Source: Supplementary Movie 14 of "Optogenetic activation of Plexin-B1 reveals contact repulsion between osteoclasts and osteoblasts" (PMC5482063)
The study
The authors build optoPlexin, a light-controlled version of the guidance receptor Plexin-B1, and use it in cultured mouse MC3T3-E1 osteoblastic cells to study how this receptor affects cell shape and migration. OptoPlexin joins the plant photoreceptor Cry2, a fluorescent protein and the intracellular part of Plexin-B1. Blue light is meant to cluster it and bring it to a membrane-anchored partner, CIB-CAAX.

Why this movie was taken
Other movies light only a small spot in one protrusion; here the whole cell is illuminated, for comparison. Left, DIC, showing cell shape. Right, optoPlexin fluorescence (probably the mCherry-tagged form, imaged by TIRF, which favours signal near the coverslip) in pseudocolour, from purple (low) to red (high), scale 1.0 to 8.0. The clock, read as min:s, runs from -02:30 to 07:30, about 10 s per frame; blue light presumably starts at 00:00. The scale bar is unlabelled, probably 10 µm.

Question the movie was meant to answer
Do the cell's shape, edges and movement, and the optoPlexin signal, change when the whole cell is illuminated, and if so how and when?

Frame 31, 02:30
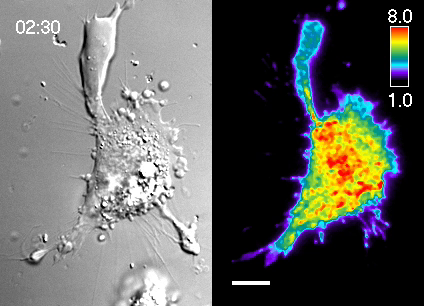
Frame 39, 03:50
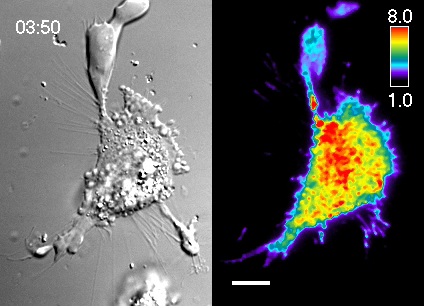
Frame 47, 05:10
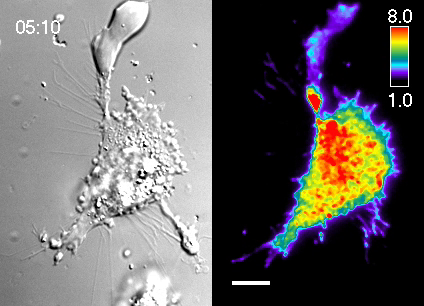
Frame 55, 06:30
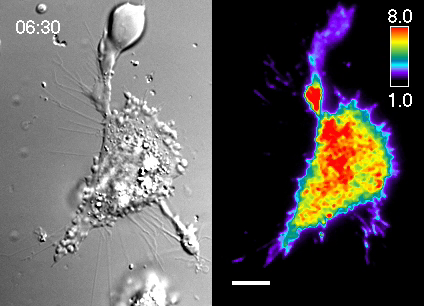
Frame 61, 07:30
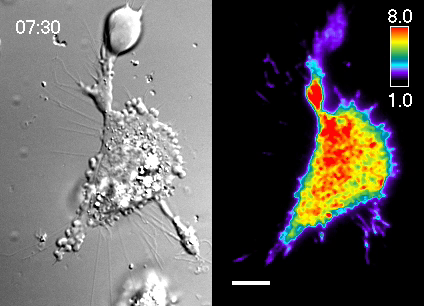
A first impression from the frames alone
The lamella empties outward into a smooth, unblebbed ball while the body blebs. Seen: a thin distal process swells from about 02:50, the lamella narrows into a stalk as the lobe enlarges, and by 06:30 the lobe is a smooth refractile ball, still linked to the body. It shows no blebs while the body margin is covered in them, and its basal optoPlexin signal is weak. Inference: the narrow neck may separate two pressure compartments, so lamellar cytoplasm moves to the distal end instead of returning to the body. Its cortex may have less myosin, lower pressure or firmer membrane attachment. Recoil from an anchor outside the field could contribute. The result resembles partial pinching off of a cytoplasmic fragment.

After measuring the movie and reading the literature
Collapsing cell front empties outward into a ball
In one cell lit all over to switch on a repulsive receptor, the main protrusion did not simply pull back: over about four minutes most of it gathered into a smooth ball at its outer tip, joined to the bubbling cell body by a thin stalk.

Limits first. This is one event in one cell. Volume in 3D, exchange through the stalk, myosin and pressure cannot be tested from the file, and no opened movie is a whole-cell repeat or a light-only control in this cell type.

What is seen: the stage is still. At 01:20 there is no distal process; at 01:30 a thin spike leaves the upper-right corner of the lamella, and from about 02:30 it flattens and swells. It did not begin as a mass outside the field, though its tip is out of view for about a minute and its upper edge is cropped until about 05:20.

Traced outlines show two phases. From 03:20 to 07:30 the lamella falls from 2192 to 456 pixels while the lobe grows from 575 to 1722. Granules appear in the neck and lobe as the lamella loses its own, although none was tracked across. Transfer from lamella to lobe in this phase is the best reading, about 80%. Earlier, from 02:00 to 03:20, the lobe grows with almost no lamella loss, and a crude optical-mass estimate rises about 40% before falling again. That counts against a simple closed exchange: some cytoplasm may have entered from the body before the stalk closed, or the estimate is wrong.

The order of events suggests why. The base of the lamella peels off, leaves retraction fibres and narrows to a stalk, while the tip stays tethered by spikes. Material beyond the stalk then rounds up at the anchored end. Whether contraction squeezes it there or the unstuck lamella rounds passively is untested.

The mechanical claims about the ball are weak. Its outline looks smooth while the body blebs, but my rim measure did not separate them (14.9 against 16.5). A smaller process of the same cell first has a smooth tip bead and later blebs heavily. The weak basal signal (about 2 against 6.5) is expected of a rounded object in TIRF. The stalk is not inert: a bright optoPlexin patch grows there and a new veil spreads from it late in the movie.

The full event repeats in 0 of 5 movies; smaller tip swellings occur in 2 of 5, both locally lit. The COS-7 movie cannot test it.

The paper says only that whole-cell light collapsed all protrusions; Supplementary Fig. 5, the figure cited beside it, shows no such lobe. Redistribution at constant volume into blebs is known. What remains new is the setting, in one cell: of modest interest.

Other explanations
Probabilities are judgements; rivals 2 and 3 are compatible with the transfer.
1. Pre-existing distal mass pulled into view: about 7%. Against: the process is born at the lamella corner at f25 and is thin at f28. For: its tip is outside the field at about f27-33 and the lobe is cropped until about f48.
2. Passive rounding of an unstuck, tip-tethered lamella, with no pressure-driven flow: about 40% as the driver. Not distinguishable from squeezing in DIC.
3. Early squeezing of body cytoplasm into the lamella before the stalk closes: about 40% as a contributor. For: optical-mass proxy 14.3 to 20.0 from f28 to f34. Against: that proxy is crude.
4. A single giant bleb inflated from the body after f36: about 10%. Against: thin stalk, falling summed area, emptying lamella.
5. Osmotic swelling, phototoxicity or dying fragment: about 10%. No light-only MC3T3 whole-cell control was available, so it is untested.
6. Smoothness is only transient: about 50%. The lower-left process of the same cell has a smooth tip bead at f24-40 and is blebbed by f48-61.
7. Focus or display artefact: under 3% for the shape change; likely for much of the weak lobe TIRF.

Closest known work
PMC5482063 (source, opened by keyword): same movie, reports only collapse.
Nearest opened paper: PMC6391022 (abstract and start of introduction). Zebrafish germ-cell blebs fill by cytoplasmic inflow at constant total cell volume. Same: redistribution within a cell. Differs: bleb from a cell body, no emptied lamella, no stalk. What is left as new is only the setting: a lamella gathering into a tethered tip ball after whole-cell Plexin-B1 activation, in 1 cell.
Abstracts or openings only: PMC3989058 (blebs driven by contractile pressure); PMC5309899, PMC5477492, PMC9989885 (optogenetic RhoA and force); PMC12113259 (RhoA GEF recruitment giving retraction or protrusion); PMC5206284 (model of lamellipodial fragments).
From memory, untested: retraction bulbs, pearling, cytoplasts.

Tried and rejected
Automatic DIC outlines failed, so outlines were traced by hand, once. A row-by-row DIC moment was contaminated by debris and missed part of the lobe. The first pseudocolour inversion used a wrong colour-bar range; replaced by a check. Rim-activity test did not discriminate. My first draft said the optical-mass proxy had no rising trend; the numbers in a check show a rise from f28 to f34, and this is corrected here. S10 is not informative as a repeat.

